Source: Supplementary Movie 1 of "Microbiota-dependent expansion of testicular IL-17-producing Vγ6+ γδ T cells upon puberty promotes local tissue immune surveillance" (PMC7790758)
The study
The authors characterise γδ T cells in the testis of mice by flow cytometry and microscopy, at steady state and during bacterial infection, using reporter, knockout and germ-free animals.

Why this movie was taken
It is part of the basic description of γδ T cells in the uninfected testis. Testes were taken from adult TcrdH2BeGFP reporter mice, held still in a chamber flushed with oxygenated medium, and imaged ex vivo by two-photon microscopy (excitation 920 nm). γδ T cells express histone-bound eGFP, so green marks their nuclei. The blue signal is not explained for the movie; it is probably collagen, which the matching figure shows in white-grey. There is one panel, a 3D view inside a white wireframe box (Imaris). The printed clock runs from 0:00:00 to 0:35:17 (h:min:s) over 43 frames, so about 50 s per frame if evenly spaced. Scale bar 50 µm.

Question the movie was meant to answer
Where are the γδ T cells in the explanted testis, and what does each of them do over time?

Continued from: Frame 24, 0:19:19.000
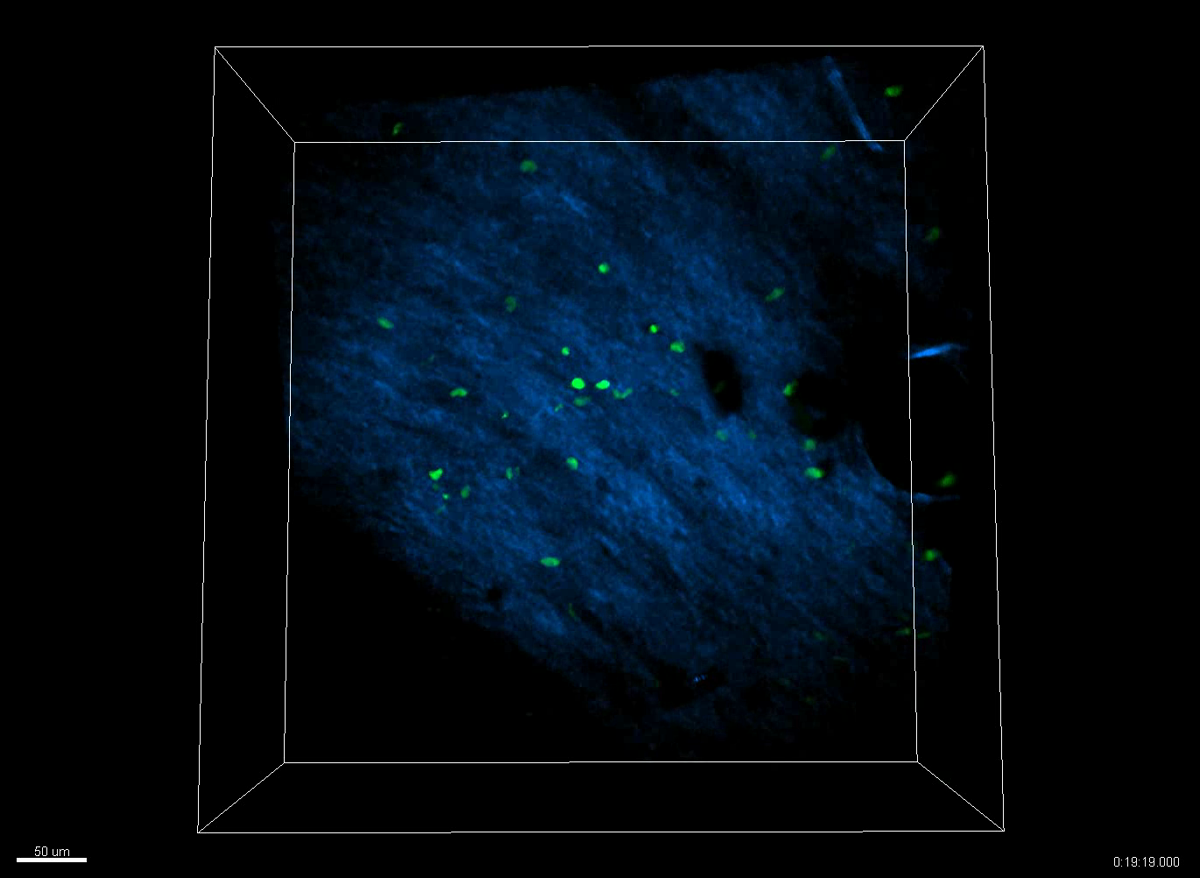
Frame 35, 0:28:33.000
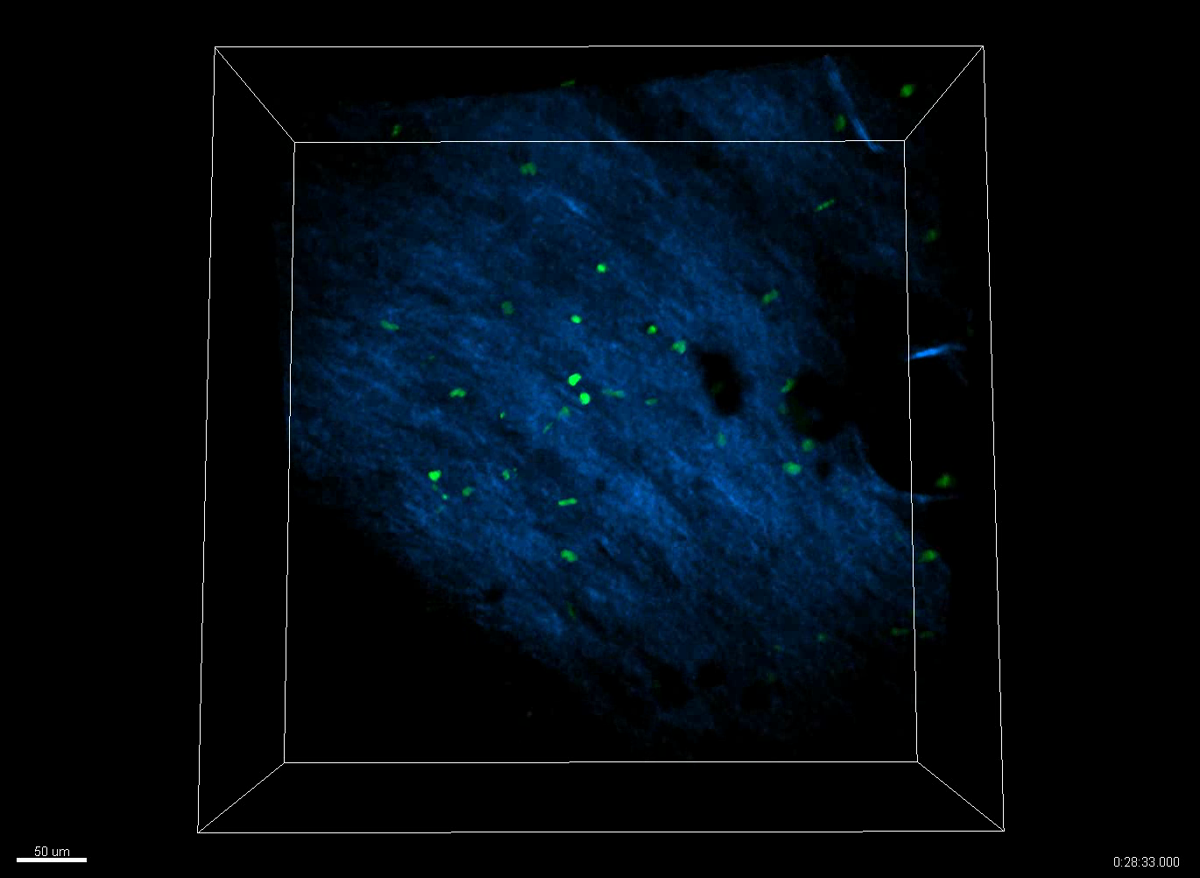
Stop-and-go movement spreads: about a third of the γδ T cells relocate by more than 10 µm in these nine minutes. Even one partner of the bright close pair, nearly still for 20 minutes, mobilises. It swings to the lower side of its partner, about 15 µm, while the partner shifts about 4 µm. Their centres approach to roughly 11 µm, then separate to about 15 µm. This could be brief cell contact or squeezing past a neighbour; nuclei alone cannot show signalling.

Several moves are returns. The former crescent cell, above the lower-margin cell, turns and goes back about 28 µm, nearly all before 25:12. At 26:53 it lies within about 1 µm of the spot it occupied at 10:04, squeezed into the same thin rod at the same angle, having passed through the same bent shape on the way. The repeat suggests that a fixed gap in the matrix shapes this nucleus. It then stays rod-like and almost parked for about two minutes, so stretching does not by itself report speed. The small nucleus above the close pair also goes back, about 25 µm, to near its starting place.

The lower-margin cell stretches, advances about 15 µm and rounds as it stops. Beside the small gap, another cell retreats about 16 µm and slows. A new cell enters near the upper tissue edge and thins as it crawls inward. Many others remain anchored, and no cluster forms at the openings.

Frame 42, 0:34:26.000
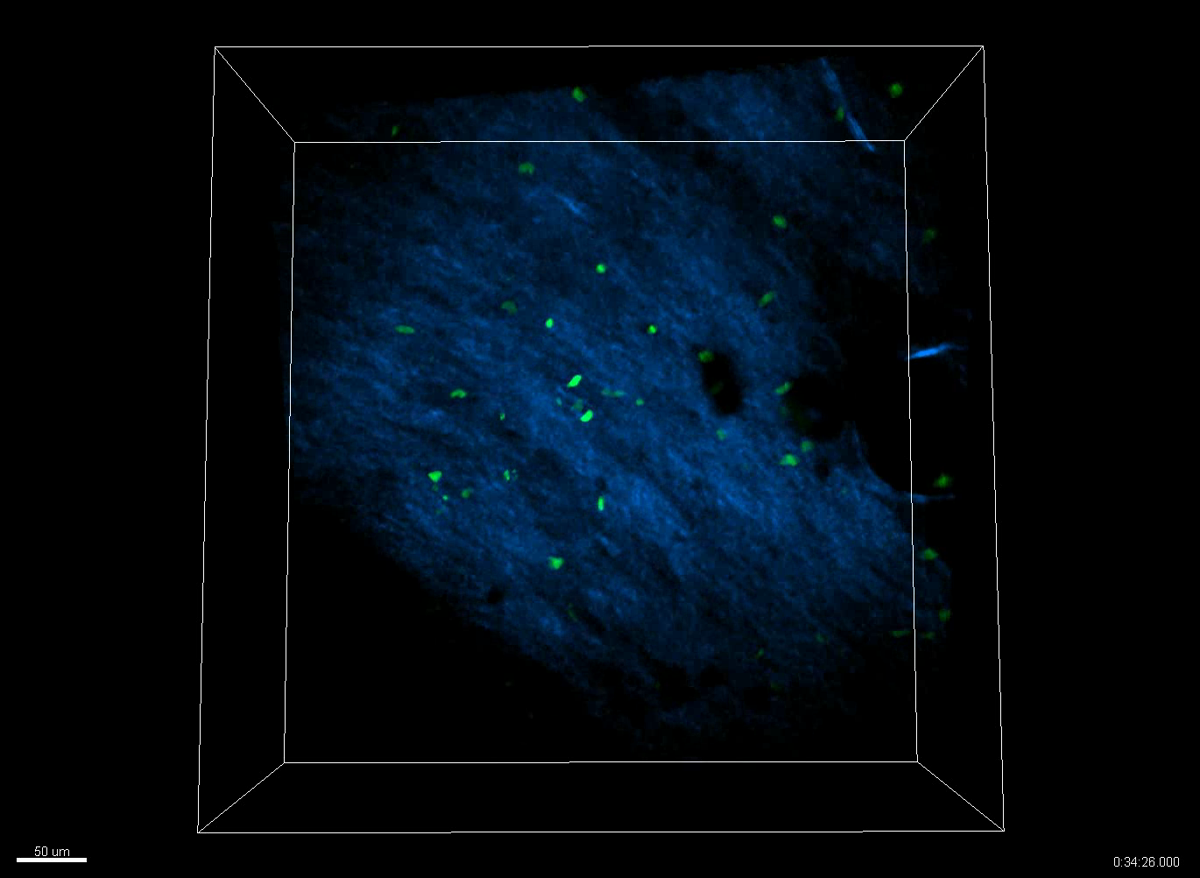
The explorers keep relocating in bursts: about 40% of the γδ T cells shift more than 5 µm in six minutes, and neither position at the opening nor proximity to a neighbour is fixed. A cell near the oval opening, probably the one that earlier retreated, moves about 19 µm back to its rim, mostly before 31:05, then settles. One cell returning is not recruitment; an attractant or simply an easier path could explain it.

The close pair separates from about 15 to 27 µm as its lower nucleus leaves and the upper one elongates in place. Meanwhile the dim nucleus comes back about 10 µm to lie between them and the small nucleus returns about 20 µm beside it, while the nucleus above the pair leaves again by about 19 µm. Any contact is therefore transient, yet the same few cells keep revisiting one patch.

The rod-shaped nucleus briefly parked above the lower-margin cell advances about 22 µm by 31:05 and rounds up with its largest step (about 9 µm). Near the upper tissue edge, the thin nucleus crawls inward about 34 µm, roughly 6 µm/min, and also rounds during its largest step (about 11 µm). In tumour cells leaving a tight pore, the nucleus likewise rounds as the cell surges forward [PMC6627020], so release from narrow gaps is a good reading here. The former rod then stretches crosswise without travelling, perhaps turning.

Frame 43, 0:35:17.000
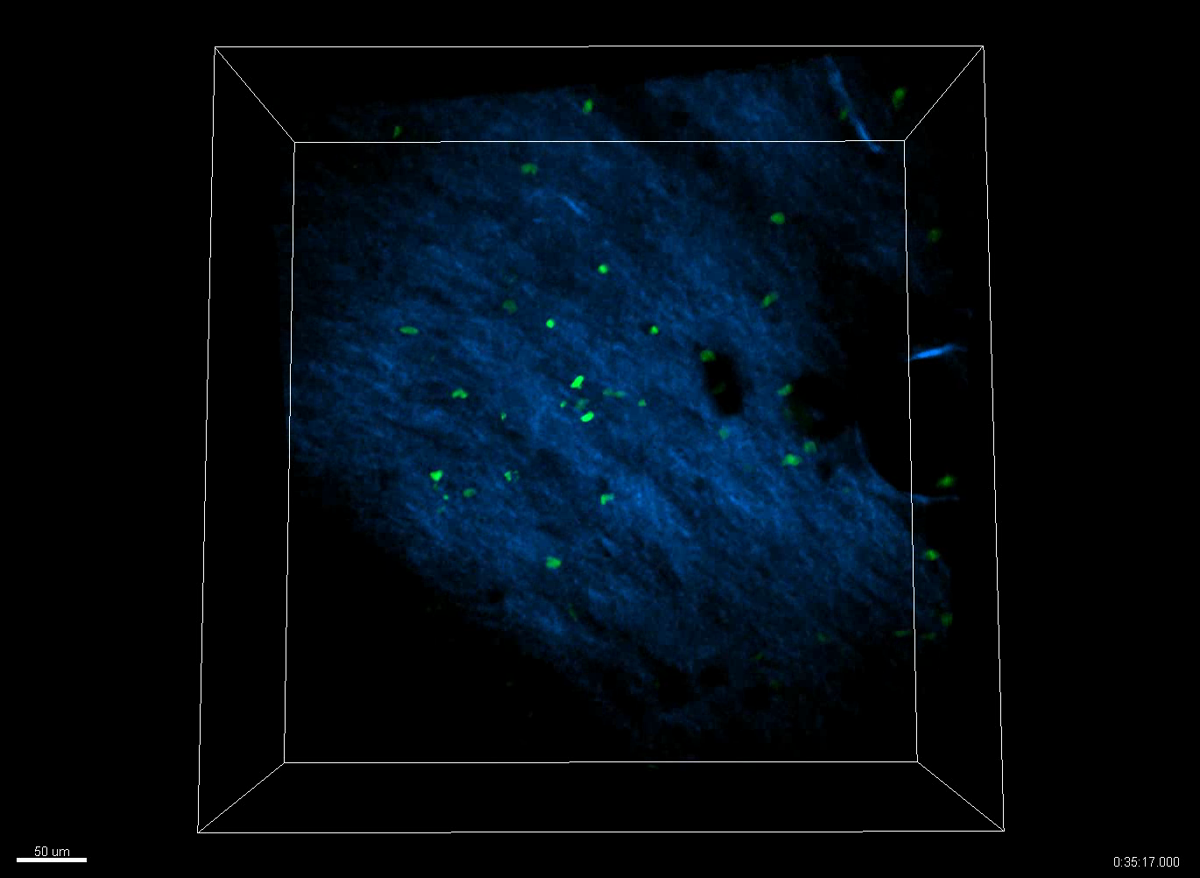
In the last 51 seconds most γδ T cells are still, as in every single step, but over the movie as a whole roughly half of those that can be followed have relocated by more than 10 µm. The clearest step belongs to a cell near the upper tissue edge, which moves inward about 10 µm beyond the drift as its round nucleus lengthens, a burst within the range of T-cell crawling.

Above the lower-margin cell, the nucleus that had stretched crosswise becomes L-shaped and shifts about 4 µm. This supports the earlier guess that it was turning, probably with one end entering a new gap while the rest follows.

The cell at the oval opening stays on its rim, and the close pair remains about 26 µm apart. Over 35 minutes this fits a population in which anchored cells sit beside cells that make intermittent local excursions, without visible division or gathering at the openings. Nuclei alone cannot show what the cells sense, and half an hour cannot prove long-term residence.

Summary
Γδ T cells in the uninfected testis explant form a sparse population, still at most moments but not fixed. A few dozen nuclei, marked by histone-bound eGFP, lie mostly singly on or within a fibrous sheet, probably capsule collagen. Over the first 3 min 21 s a minority begin moving independently of the shared drift, with a fastest step of about 10 µm in 50 s. Between 3:21 and 9:14, two cells travel about 40 µm, one across the fibre grain and one where almost no fibres show, while most cells stay within about 5 µm.

Later the explorers pause, reverse and restart, and cells that had been still set off. The lower-margin cell turns back by 9:14, stops and resumes; the close pair rearranges by 28:33 and stands about 27 µm apart by 34:26; a cell retreats from the oval opening and probably the same one returns after 28:33. Of 37 nuclei followed for all or part of the movie, 16 stay within 8 µm and 21 range over 13 µm or more. Nuclei stretch, bend and round up, as expected when leukocytes squeeze through matrix, though rotation contributes. I saw no division and no gathering at the openings. This suits local surveillance, but sensing and long-term residence were not tested.

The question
The movie answers this partly. On location, γδ T cells are dispersed across a probable collagen sheet, with some near openings and tissue edges (0:00:00 onward). Without vessel, tubule or capsule markers, it cannot place them in a named compartment, and the 3D projection leaves depth uncertain.

On behaviour, the answer is clearer: in any 50 s few cells move (about one step in seven exceeds 3 µm), but cells take turns, so by 35:17 roughly half have made an excursion and about a third of those seen at both ends lie more than 10 µm from their start. They move in bursts (2:31-9:14, 16:37-19:19, 28:33-35:17). "Each" cell is not resolved: some nuclei change depth or leave the volume, so one traveller may be counted twice, and nuclear labelling hides cell bodies that may probe without moving.

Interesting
1. Several excursions return. The cell at the oval opening leaves and probably comes back; the nucleus above the bright pair moves about 33 µm away by 15:57, is near its start at 28:33, then leaves again; and two dim nuclei beside the pair leave and come back. This could mean small home ranges. Confidence is moderate; test with longer 3D tracking, displacement-versus-time analysis and a vessel dye.

2. One nucleus is squeezed into the same thin rod, at the same spot and angle, at 10:04 and 26:53, parks for about two minutes the second time, then advances and rounds by 31:05. A fixed matrix gap could shape and slow it. The sequence is fairly certain, the cause is not; test with membrane and second-harmonic collagen imaging, plus myosin II inhibition or collagenase.

3. Small eGFP-like specks near the lower-margin crawlers stay in nearly the same place for 35 minutes. They could be nuclear fragments held by macrophages, or autofluorescence. Confidence is low; test with reporter-negative controls, macrophage labelling and a cell-death dye.

